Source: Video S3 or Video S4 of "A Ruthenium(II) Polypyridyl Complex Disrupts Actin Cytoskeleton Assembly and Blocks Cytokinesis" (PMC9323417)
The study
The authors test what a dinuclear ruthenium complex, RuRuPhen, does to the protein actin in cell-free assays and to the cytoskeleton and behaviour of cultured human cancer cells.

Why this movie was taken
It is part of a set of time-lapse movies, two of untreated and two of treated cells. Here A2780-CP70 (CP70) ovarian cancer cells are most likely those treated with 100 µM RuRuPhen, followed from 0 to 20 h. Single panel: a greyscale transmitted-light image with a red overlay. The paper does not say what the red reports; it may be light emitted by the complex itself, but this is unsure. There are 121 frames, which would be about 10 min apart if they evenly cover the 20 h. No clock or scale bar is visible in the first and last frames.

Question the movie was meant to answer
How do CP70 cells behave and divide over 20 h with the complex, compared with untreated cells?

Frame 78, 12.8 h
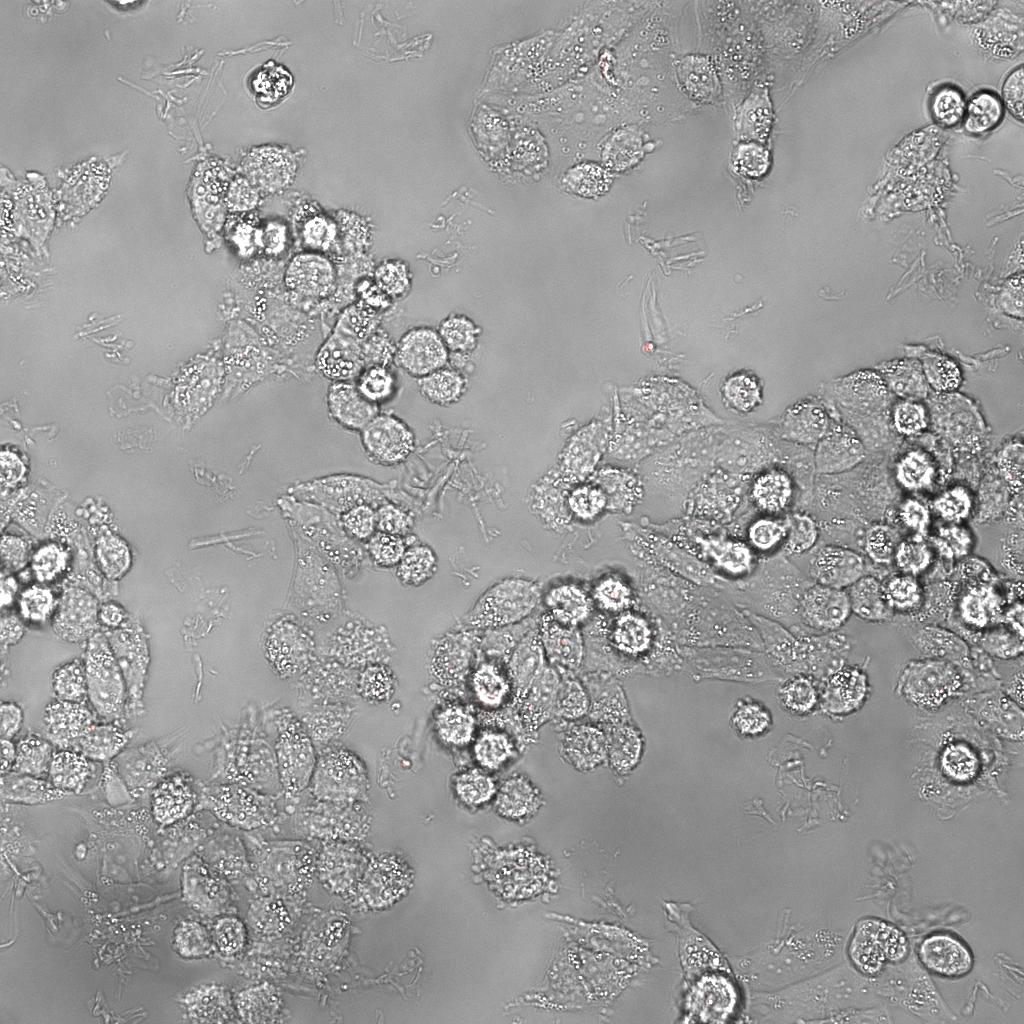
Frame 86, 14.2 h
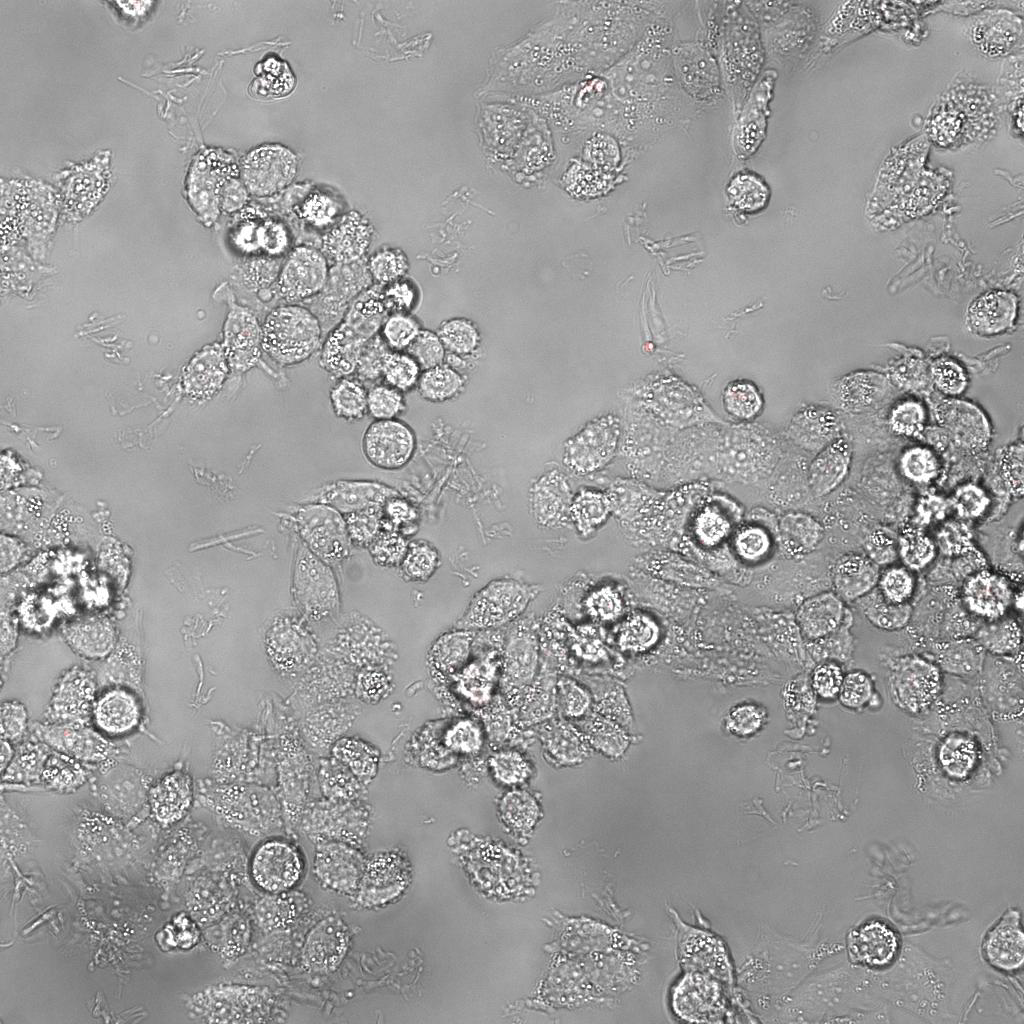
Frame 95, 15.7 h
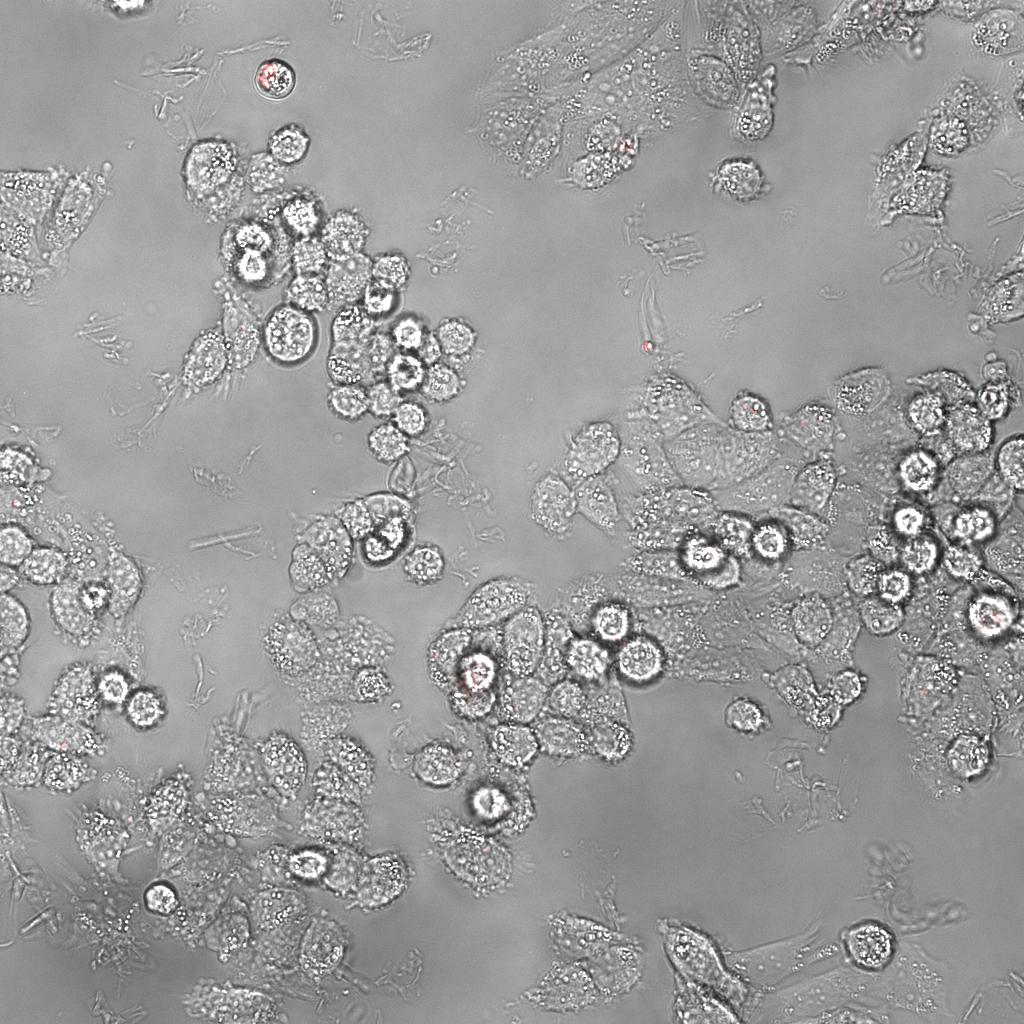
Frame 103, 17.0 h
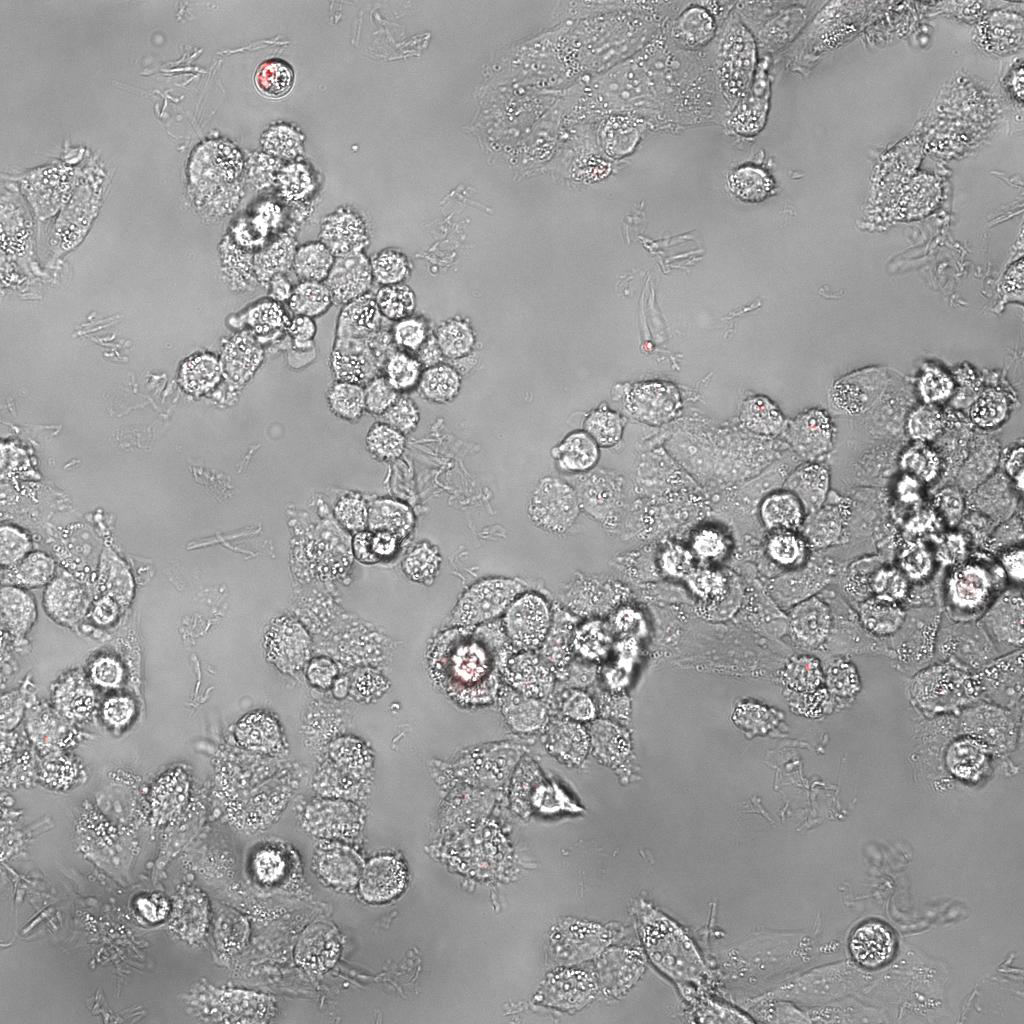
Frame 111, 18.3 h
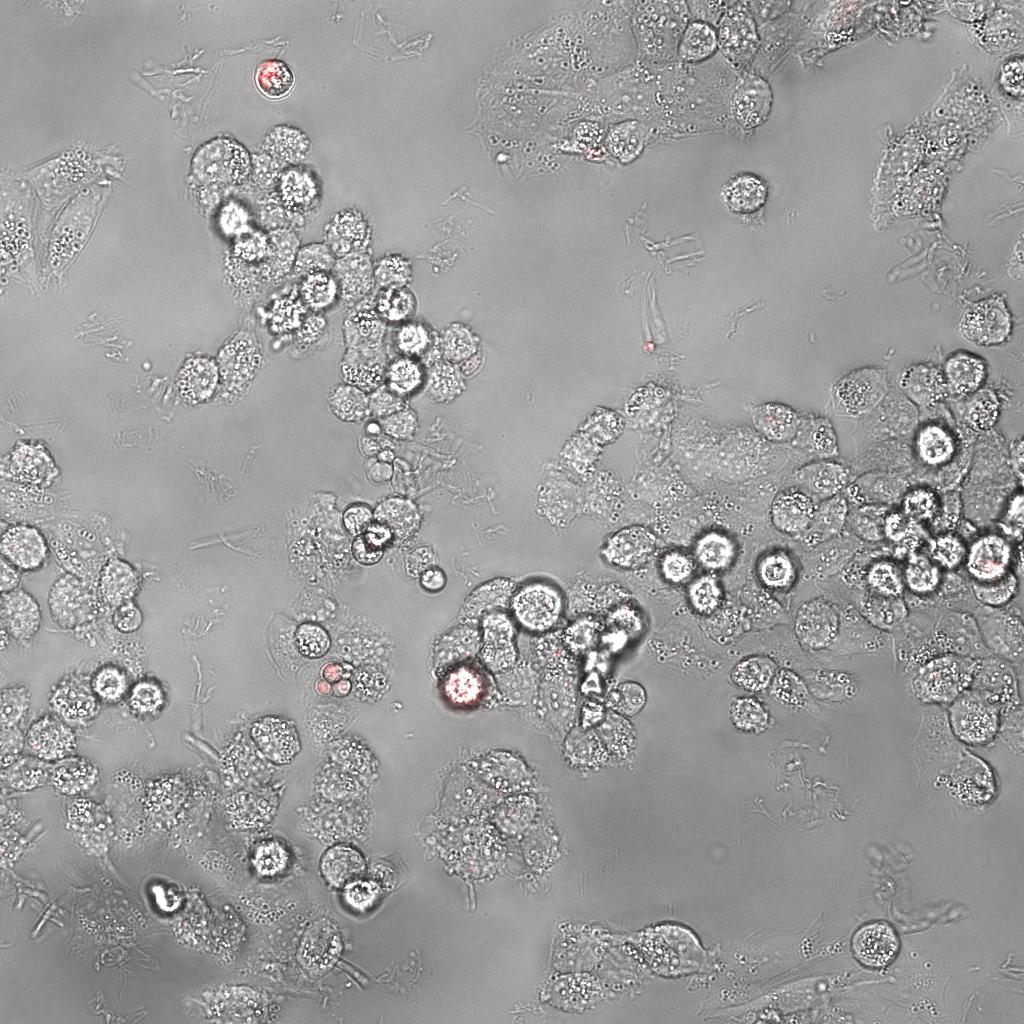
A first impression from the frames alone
A cell gains punctate overlay signal and then spreads instead of dying. In the close-ups this cell is round and essentially unlabelled for hours. It shows a few overlay puncta from about 13.0-14.2 h, then flattens onto the sheet by about 16.0-16.5 h with the puncta still present. By 17.0 h the neighbour carries puncta too. This differs from the lobed cells, which label diffusely after collapse. If the overlay is the complex, a live cell may take it up into vesicles while adhesion still works, so label would not equal death. Adhering debris is the main alternative. The notes treated such specks only as a group.

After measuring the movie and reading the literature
Intact-looking cells slowly gain faint red specks
In one movie of ruthenium-treated cancer cells, two neighbouring cells slowly gather faint red specks yet keep changing shape for hours, so red does not simply mark dead cells, but nobody has tested what the red light is or whether the specks lie inside the cells.

What could not be tested comes first: the files contain no death dye, depth sections, lysosome marker or spectrum, so viability, vesicles and ruthenium emission are inferred.

The specks themselves are real. From about 11-12 h a compact round cell at the edge of the right-hand sheet gains faint red that reaches a plateau by about 14 h: summed red goes from 45±145 to 2844±443 while a blank patch reads zero and a stationary speck is steady (f47-90). Almost all red pixels in the tracked window (3600 of 3656) lie in the outline and move with the cell. The neighbour follows by 15-16 h, but in a period when the reference speck also begins to grow, so its size of rise is less secure. The two look like daughters of one division at about 5.3-5.5 h.

The first reader's second half is wrong in its wording. The cell does not flatten. It docks, goes oval, rounds up and goes oval again; its footprint grows 9-15% and it ends domed. Its red falls in the last frames, from focus change or real loss.

Still, 2 of 2 tracked cells keep reshaping after labelling, the first for about six hours. By eye at 17.3 h, 9 of 16 red objects are faint specks in intact-looking cells, several near threshold; 3 are bright round cells with broad red. One of those was seen to bleb and then fill. So the overlay is not simply a death mark in this movie. One cell even divides with a red clump attached, and by eye that cell stands unremarked in Figure 5a. That clump probably later drifts as a ribbon over other cells, so some red is carried debris.

What emits the red is open. The authors report strong uptake within an hour, far earlier than these specks, and the parent complex is described as nuclear. A presumed untreated movie shows red granules stuck to living cells, while another shows none in sampled mid-movie frames; scales differ. Autofluorescence therefore remains a strong rival. Another ruthenium complex is known to label vesicles of live cells, so even the favoured reading would be a new case of a known kind.

I put specks in or on living cells at 0.75, and intracellular ruthenium at 0.35. A death dye, lysosome dye, z-sections and a spectrum, with matched untreated cells, would settle it.

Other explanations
1. Autofluorescent lysosomal material in stressed or illuminated cells: about 0.3. For: s002 red granules, late rise long after the measured early uptake, specks among refractile granules. Against: no red in sampled mid-movie frames of s005, though its scale is unknown. 

2. Debris or precipitate carried on or swallowed by cells: about 0.2. For: a refractile red clump rides on a dividing cell at f52-57 and a red ribbon, probably the same material, moves over spread cells later; rods litter the dish. Against: in A the signal rises gradually and no clump is seen arriving; rods themselves are not red. 

3. Early membrane leak in cells beginning to die: about 0.1. For: A and B look more granular late. Against: no blebbing or broad fill by 20 h. 

4. Display gain, focus or codec artefact as the whole cause: about 0.05. Against: speck stable at f47-90 while A rises, blank disc 0. It may still shape B's later values and A's late fall.

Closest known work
Nearest: PMC4357851 (opened). Another Ru(II) complex appears as luminescent spots in vesicles of live MCF-7 and RPE cells and moves inward within an hour. Same: puncta in living cells. Differs: other complex, identified emission, fast. 

PMC4285105 (opened): a lipophilic relative lies in perinuclear and vacuolar regions of live MCF-7 cells; the parent (RuRuPhen) targets nuclear DNA. 

PMC6430095 (opened): the parent is taken up by live cells and images the nucleus; its TAP analogue overlaps little with LysoTracker (Pearson 0.06). This goes against assuming lysosomal RuRuPhen. 

PMC8973892, PMC5412314 (openings only): autofluorescent granules accumulate in cells. 

Left as new: only the late (11-16 h) appearance of faint red specks in two still-reshaping CP70 cells, with unknown emitter.

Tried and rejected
Gain ramp as cause of A's rise: speck peak and sum steady f47-90, rejected there; not rejected after about f100, where speck sum grows to 5868. Chance overlap: 98% of red pixels inside the moving outline. Red following bright granules: mean grey percentile 0.54, no brightness bias, so colocalisation with refractile granules is also not shown quantitatively. Clipping: 2-10% of red pixels at R>=253 in four frames. True spreading: not supported. Untreated comparison at absolute scale: impossible. Live/dead sorting of red objects: by eye only, f105.

